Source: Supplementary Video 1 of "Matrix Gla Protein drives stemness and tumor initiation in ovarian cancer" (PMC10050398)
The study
The authors remove MGP, a secreted extracellular matrix protein, from human ovarian cancer cells that make it (OVCAR3, CRISPR-Cas9 knockout), or add it to cells with little or none (COV318), and test how the cells behave.

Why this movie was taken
It models the meeting of tumour cell aggregates with the mesothelium, the cell layer lining the peritoneum. Human mesothelial MeT5A cells expressing RFP (red) were grown as a monolayer for 24 h. Cancer cell aggregates (300 cells seeded per well, 24 h in non-adherent round-bottom wells) were then placed on top. Red fluorescence is overlaid on a grey transmitted-light image; the paper gives no fluorescent label for the cancer cells in this assay. Two fields are shown side by side, one aggregate in each. The panels are unlabelled; from the order in the text, they are probably OVCAR3 control (left) and OVCAR3 MGP knockout (right), but this is not certain. Images every 2 h; the printed clock runs from 0 to 48 h. Scale bars 100 µm.

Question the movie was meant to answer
What happens to each aggregate and to the mesothelial layer around it over time, and does this differ between the two panels?

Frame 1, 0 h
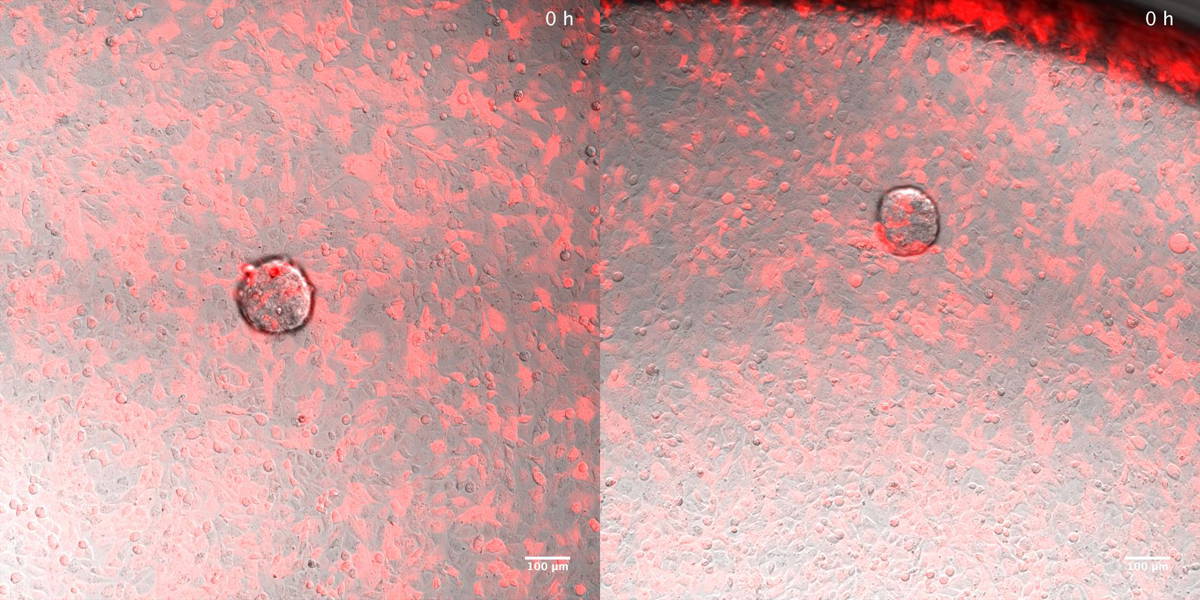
A compact ball of ovarian cancer cells rests on a mesothelial sheet in each field, modelling the moment a floating tumour aggregate in the peritoneal cavity meets the lining. Mesothelium normally forms a thin, continuous barrier over a collagen-rich matrix. In other work, ovarian cancer spheroids attach to it through integrins, CD44 (PMC8337086) and mesothelin-MUC16 binding (PMC1635730), then use actomyosin force to push the mesothelial cells aside and spread on the matrix beneath. The experiment asks whether MGP, secreted by the cancer cells, affects these steps: adhesion, spreading and clearance of the mesothelium.

At 0 h neither aggregate has visibly spread. Both keep a smooth, sharply bounded, rounded outline, so cohesion between cancer cells still outweighs any adhesion to the layer below. The left one is somewhat larger, roughly 170 µm across; the right is slightly oval, about 140 by 160 µm, a difference to remember when comparing later spread areas. The MeT5A cells are flattened and packed up to both aggregates. RFP varies greatly between them, and cells fill many RFP-poor patches, so dim areas are not necessarily holes. RFP also shows inside both aggregate outlines, in patches like those of the surrounding sheet. These are probably MeT5A cells lying beneath the balls, so the floor under each aggregate still looks covered and any clearance there should be readable. Scattered rounded cells may be dividing, loosely attached or dying.

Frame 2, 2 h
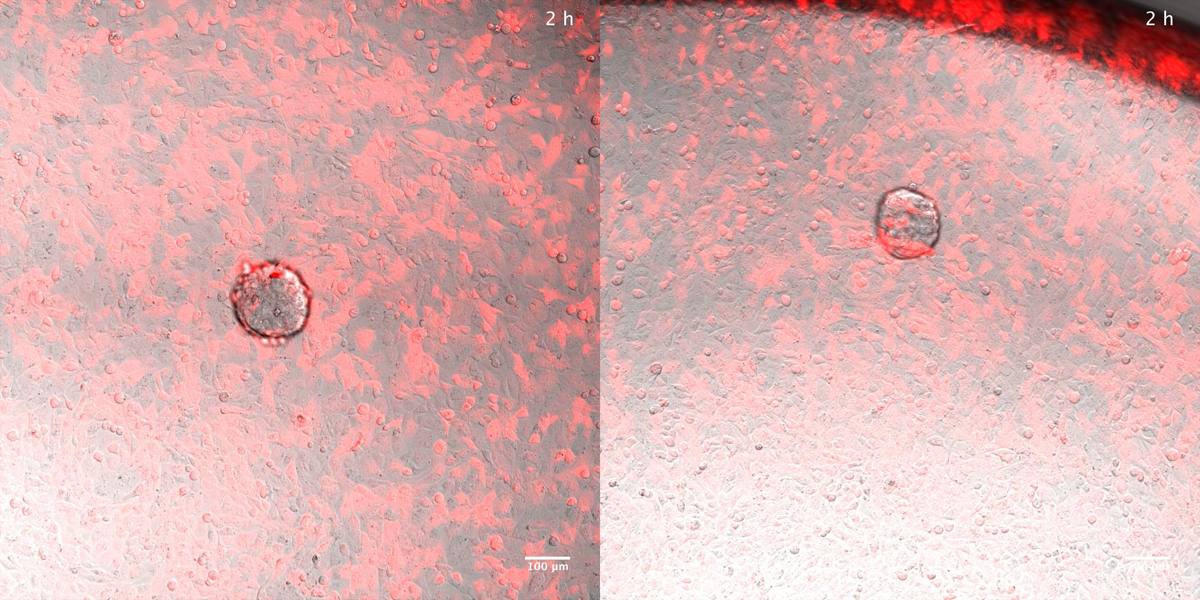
The left aggregate appears already to be opening the mesothelium beneath itself, although neither ball has spread in the first 2 h and each keeps its rounded, sharply bounded outline. RFP has disappeared from a sharp-edged area of roughly 6,000 µm² under the left ball, where patches of MeT5A signal lay at 0 h. Mesothelial cells there have probably begun to retract or be pushed aside on the hidden underside, which would mean that basal cancer cells have gained adhesion and traction while cohesion still holds the rest of the ball together. Loss of RFP from dying cells could look similar.

Under the right aggregate RFP still covers most of the footprint, brightest along the lower-left edge. A dim area under its right side was already there at 0 h, so clearance cannot yet be read.

The left aggregate also carries small, rounded RFP-positive bodies around its rim, including a new cluster along its lower edge; these may be mesothelial cells rounding up at the contact line, loose cells or debris. Outside both footprints the MeT5A sheet remains continuous. Its cells have shifted and changed shape, and some rounded cells sit in pairs, which suggests division in a still-active layer. The generally brighter field follows the transmitted light, so it does not show rising RFP expression.

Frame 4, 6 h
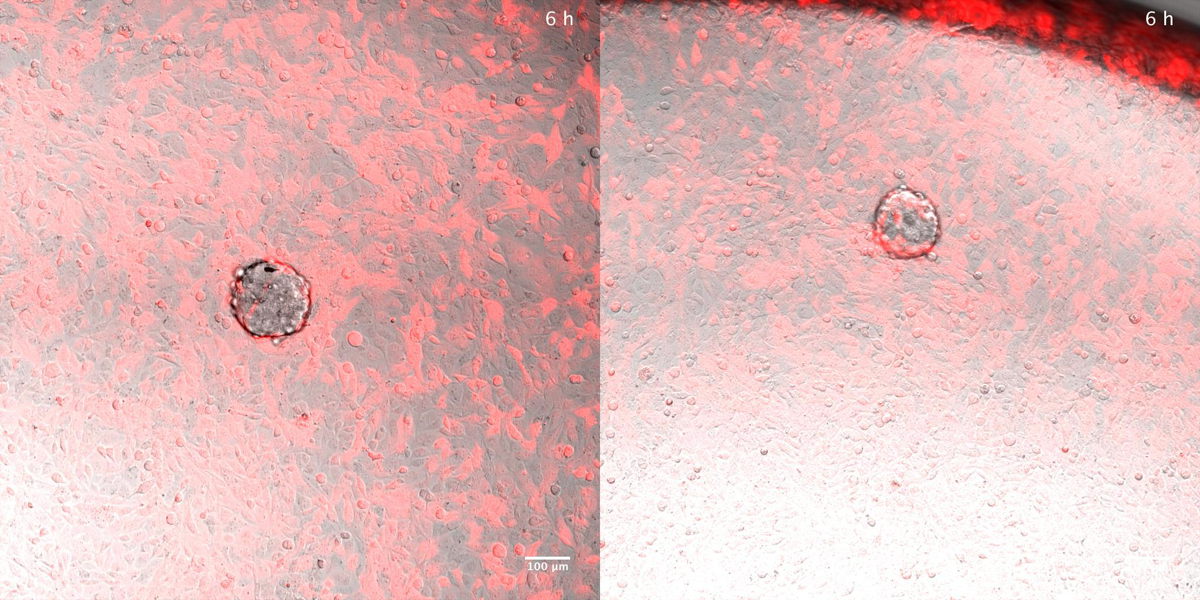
Both aggregates are now clearing mesothelium from beneath themselves while still looking unspread from above. Under the left ball the RFP-free area has grown to about 16,000 µm², roughly two-thirds of its footprint; under the right a smaller one, about 4,000 µm², has opened, with RFP-positive patches still around it. RFP is brightest just outside these openings, so MeT5A cells are probably retracting or being pushed outward and bunching at the edge, rather than simply losing their label. A thin RFP-positive strand, roughly 100 µm long, still crosses the left opening and divides it in two; it is probably a stretched mesothelial cell or process that has kept its anchorage.

Each ball keeps about its starting width and sends no flat sheet beyond its rim. The rims, however, have turned from smooth to beaded, with small, bright, rounded cells or blebs bulging out, most clearly on the left. Surface cancer cells are probably loosening or blebbing as the ball settles, though loosely attached or dying cells could look the same.

The RFP-positive cluster under the left aggregate's lower edge has largely gone. Outside both footprints the MeT5A cells reach the rims without a gap and keep changing shape and position. The panels do not yet differ in visible spreading, but clearance beneath the left one is ahead.

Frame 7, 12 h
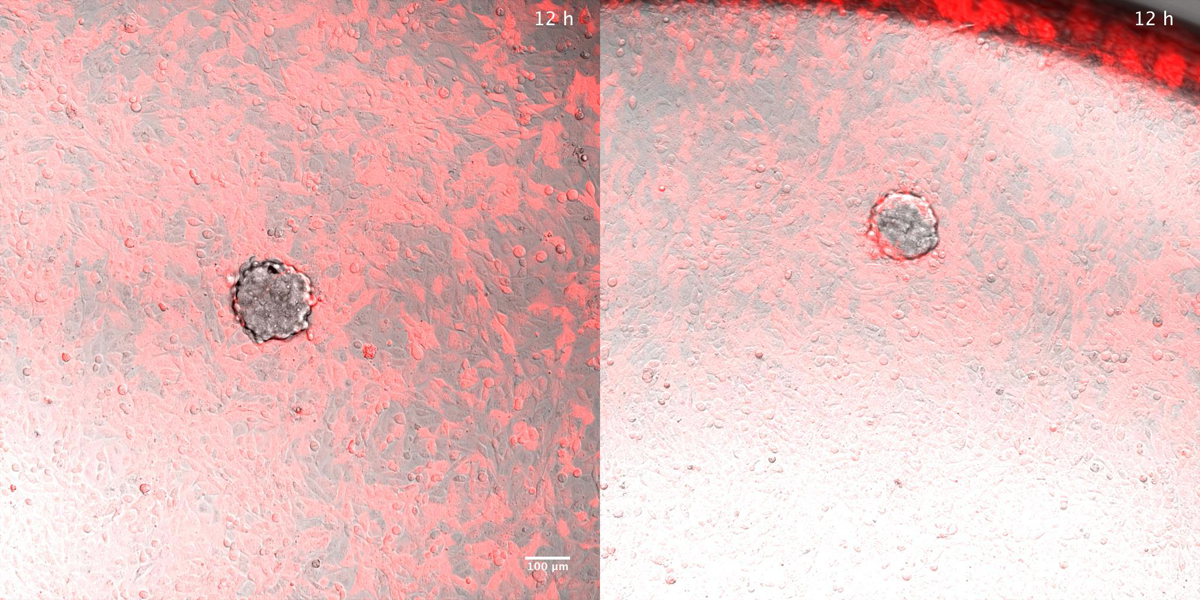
Clearance beneath the left aggregate has nearly reached its rim. The RFP-free area under it is now about 22,000 µm², close to the ball's own footprint, and at its upper-left edge a few small, RFP-free cells protrude just past the rim, possibly the first cancer cells to move outward. The RFP-positive strand still crosses the opening but is thinner. The beaded rim has become coarser and more scalloped, as individual surface cells bulge outward, so cell-cell adhesion there is probably loosening or being remodelled.

The right aggregate is doing the same more slowly. A sharp-edged RFP-free area of about 9,000 µm², roughly half its footprint, has replaced most of the RFP patches beneath it, leaving MeT5A signal as a crescent along the upper, left and lower margins. The ball itself stays near 155-160 µm across and sends nothing beyond its rim.

Outside both aggregates the MeT5A sheet is continuous and keeps rearranging, with many elongated cells lying side by side to the right of the left aggregate. In that area an RFP-bright cell has broken into a lumpy cluster that persists from 10 h, which suggests apoptosis. This is an isolated death away from the contact line, so it is not evidence of tumour-driven killing.

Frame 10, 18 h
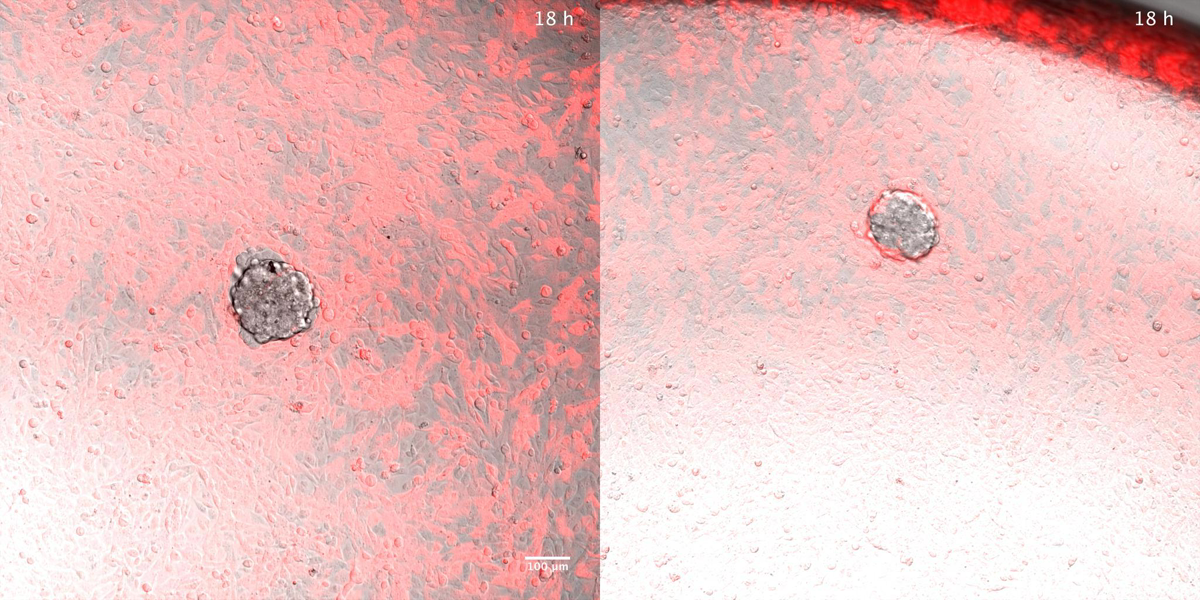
The left aggregate has passed from hidden clearance to visible spreading. From 14 h a low, grey, RFP-free lobe extends beyond its upper-left edge; it persists at 18 h, and smaller lobes show at the lower-left and right margins. The RFP-free area, about 29,000 µm², now exceeds the ball's own footprint and measures roughly 200-215 µm across, though the dense core has hardly changed. Rim cancer cells have probably gained enough traction to flatten outward, shifting the balance from cohesion toward adhesion. The lobe is continuous with the opening beneath the ball, which favours cancer cells moving onto cleared floor over RFP-poor mesothelial cells. The thin RFP-positive strand still crosses that opening, anchored at the upper-right rim.

The right aggregate stays compact at about 160 µm. Its RFP-free area has widened to about 12,000 µm² but remains mostly within the outline, and RFP still lines much of its edge. Only one small, smooth RFP-free lobe shows on its right flank. This is the first difference in outward spreading, from one aggregate each.

Outside the lobes the MeT5A cells meet both aggregates and keep rearranging, and the lumpy, probably apoptotic cell persists without a hole opening around it.

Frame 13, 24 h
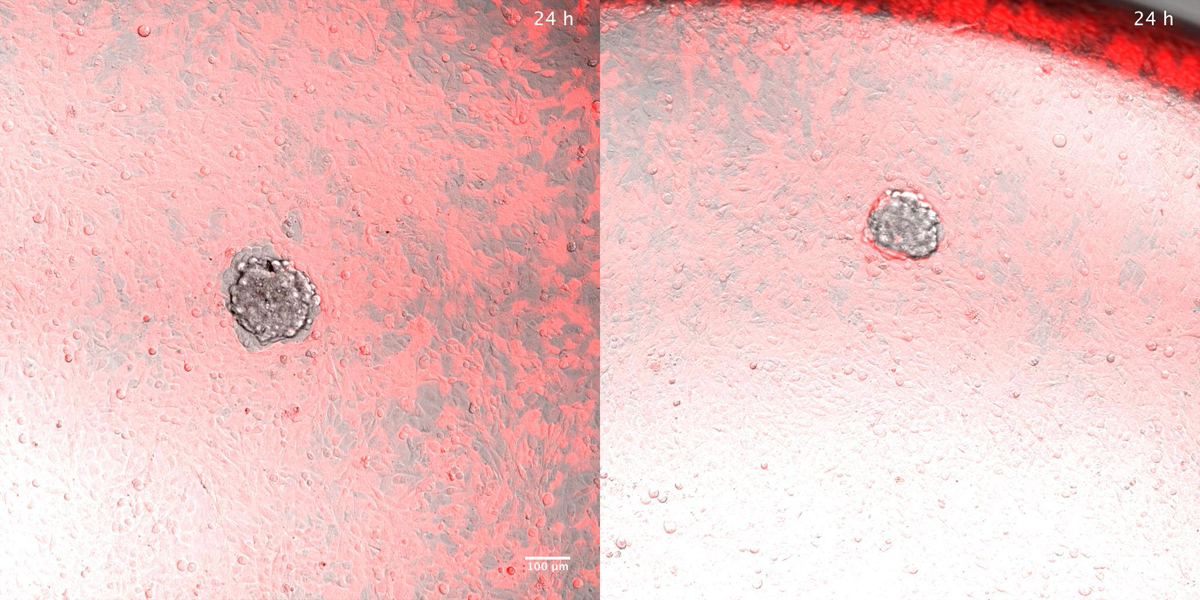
The left aggregate has moved from a first lobe to broader spreading. Its upper-left lobe persists, and a thin, grey, RFP-free skirt now runs down the left flank and under the lower and lower-right edges, making the footprint roughly 220-240 µm across. The dense core stays beaded and nearly unchanged in size, so basal cancer cells are probably flattening outward while most of the ball remains cohesive.

The mesothelial RFP signal stops at the skirt's outer edge and is brightest close to it, so MeT5A cells are probably being displaced and crowded. The RFP-free area has grown steadily since 12 h, by about 1,100 µm² per hour. The strand crossing it has now thinned and broken up, as if the last mesothelial anchorage there gave way. No bare gap opens beyond the skirt. A small RFP-poor patch just above the aggregate, clear since 20 h, is separate and could be a dim mesothelial cell, a settled cancer cell or a small opening.

The right aggregate is also opening the layer, at about half that rate: its RFP-free area is near 15,000 µm² and now fills most of the outline, which has widened to about 170 µm. Its RFP rim persists along the upper-left and lower edges, but a narrow RFP-free fringe lies along the right flank. The difference between panels is therefore one of extent, still from one aggregate each.

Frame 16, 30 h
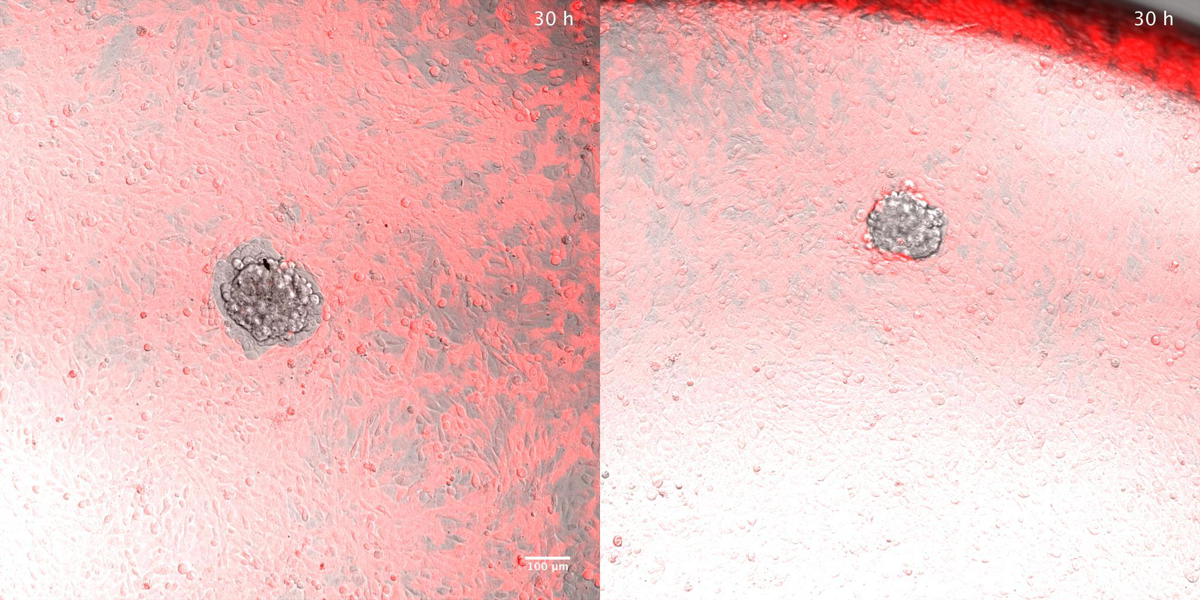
The left aggregate continues to spread: its grey, RFP-free skirt has widened steadily to a footprint of roughly 245-270 µm. It advances most along the left flank and at the lower-left, where it draws out into a blunt point, and less on the right, so traction is uneven around the rim. It is held back most at the upper right, where the mesothelial strand had been anchored and RFP-positive cells still touch the core. The dense core stays about the same width while its surface cells become rounder and more distinct. Basal cancer cells are probably crawling outward while upper cells loosen; proliferation could also contribute.

The mesothelial RFP boundary has moved out with the skirt, and MeT5A cells still abut it without a bare gap. Since MeT5A signal was visible through the whole ball at the start, cancer cells sliding over the layer should not hide it, so displacement fits better than overgrowth.

The right aggregate stays compact, about 180 µm wide but still only about 155 µm high. Its RFP-free area, about 18,000 µm², has caught up with its starting footprint, and the fringe on its right flank has moved out by about 20 µm since 24 h. Rounded, partly RFP-positive bodies now bulge from its top, and could be loosening cancer cells, attached mesothelial cells or dying cells. It clears the layer mainly under itself, so the panels diverge further.

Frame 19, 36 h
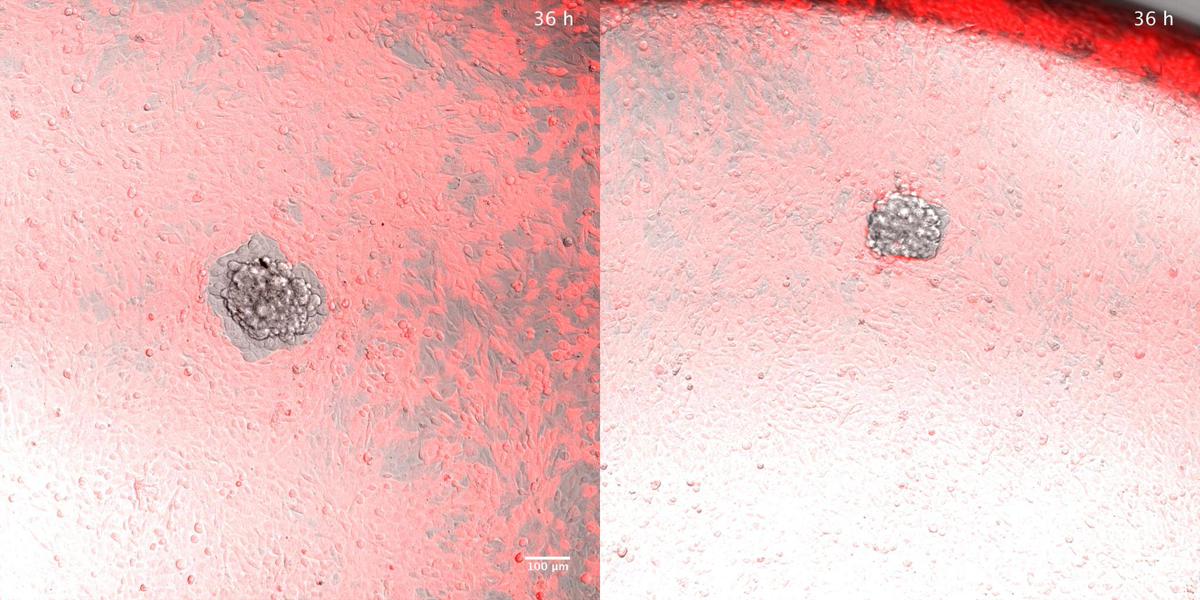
The left aggregate keeps spreading, and its outgrowth now nearly surrounds it. The RFP-free skirt widens at an unchanged pace, to roughly 265-280 µm across, and fills in along the right margin that had lagged; only a notch at the upper right, beside the old strand anchorage, still brings RFP-positive cells up to the core. Outlines of flat cells show within the skirt, strengthening the view that it is a cohesive sheet of cancer cells. These cells probably pull on one another as they crawl, while the dense core remains piled above them.

The mesothelial RFP boundary retreats with this front without leaving a bare gap, so displacement still fits best. A few rounded RFP-positive cells sit against the right margin and small fragments lie below it. They could be dividing, detaching or dying, and similar ones far away argue against contact-driven killing.

The right aggregate remains compact and becomes squarer. It keeps its RFP-positive bodies and rim, and the grey fringe on its right flank has broadened at the upper-right corner. Clearance has otherwise slowed: its RFP-free area, about 18,500 µm², has barely grown since 30 h, so its few spreading cells gain little ground. The RFP-poor patch above the left aggregate changes shape but stays separate.

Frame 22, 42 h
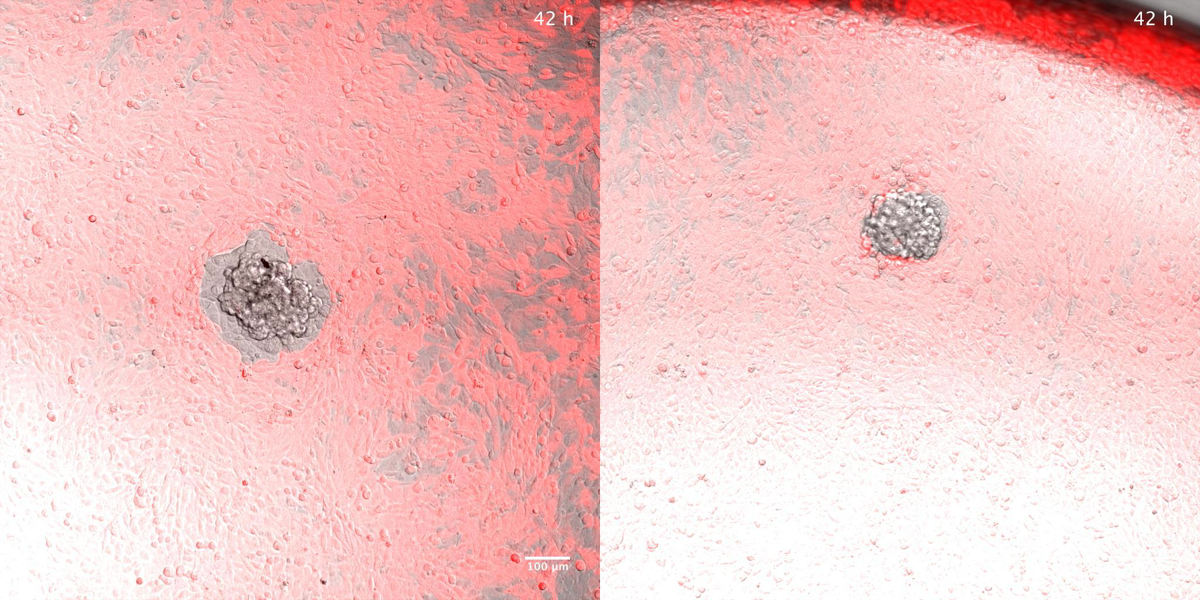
The left aggregate is still converting cohesion into spreading at a slow, steady pace: its RFP-free skirt has grown to roughly 280-295 µm across, and the cleared area to about 56,000 µm², still adding about 1,100 µm² per hour. Flat cells with visible outlines still advance together as a sheet, with little sign of single cells breaking away. The core above them is now more irregular and fissured, especially near its top, so cells piled there are probably loosening and feeding the sheet, though some may be dying.

MeT5A cells again meet the moving edge without a gap, and elongated ones lie beside its lower-right margin, possibly compressed or steered by the front. The rounded RFP-positive cells seen at the right margin have largely dispersed, which argues against sustained local killing. Distant RFP-poor patches containing flat cells persist, so a single dim patch does not prove clearance; the steady growth of one sharp-edged area does so far better.

The right aggregate stays compact and blocky, about 190 by 155 µm. Its fringe has pushed out at the upper-right corner by about 20 µm since 36 h, taking the RFP-free area to about 20,000 µm². This is real but small spreading, confined to one side, while RFP-positive material still lines its left and lower edges.

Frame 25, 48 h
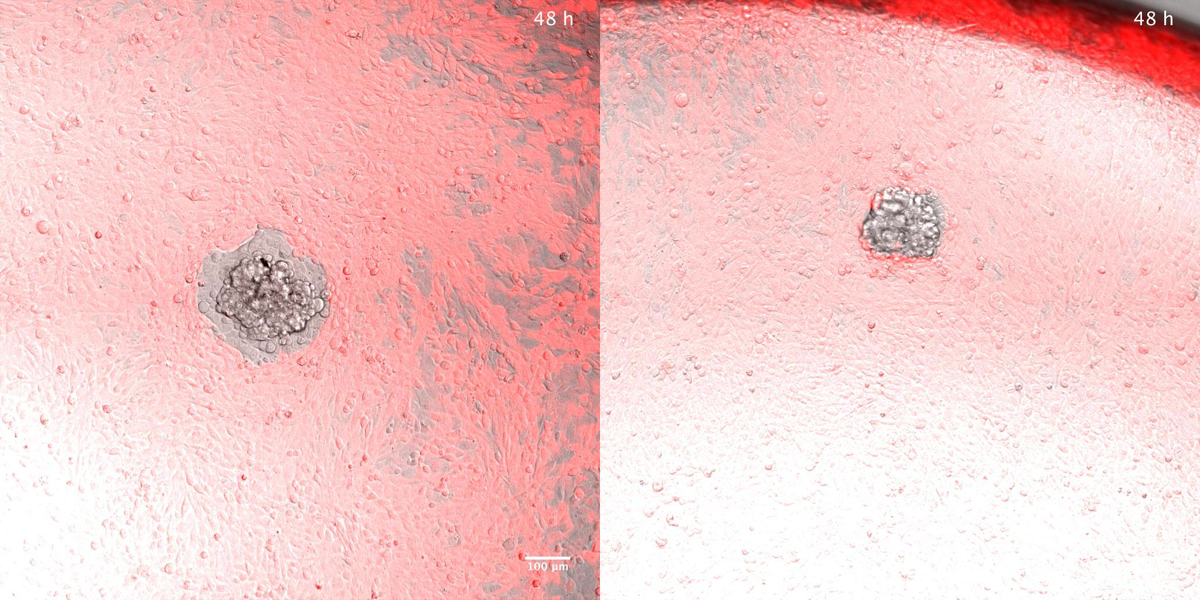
The left aggregate's spreading has slowed to about half its earlier rate: its RFP-free skirt reaches roughly 290-305 µm and its cleared area about 60,000 µm². The blunt lower-left point has smoothed into the rim, so the cells still move as a cohesive sheet. Tension within the sheet or resistance from the packed MeT5A cells, which still abut it without a gap, may be limiting advance. Rounded core cells remain piled above.

The right aggregate stays near 180 by 155 µm, with only the narrow fringe on its right side. Its surface has coarsened into larger rounded cells or blebs, suggesting loosening or cell stress rather than productive spreading. RFP-positive material still lines its left and lower edges, and its cleared area has stopped growing at about 20,000 µm².

Over 48 h the left cleared area came to about 2.5 times its starting footprint. The right cleared about 1.1 times its own, essentially the floor beneath it, and widened more than it grew, since its height hardly changed. If the right is the MGP knockout, this fits MGP supporting spreading and outward clearance more than the first opening of the layer, but each panel shows one aggregate, and the left started larger.

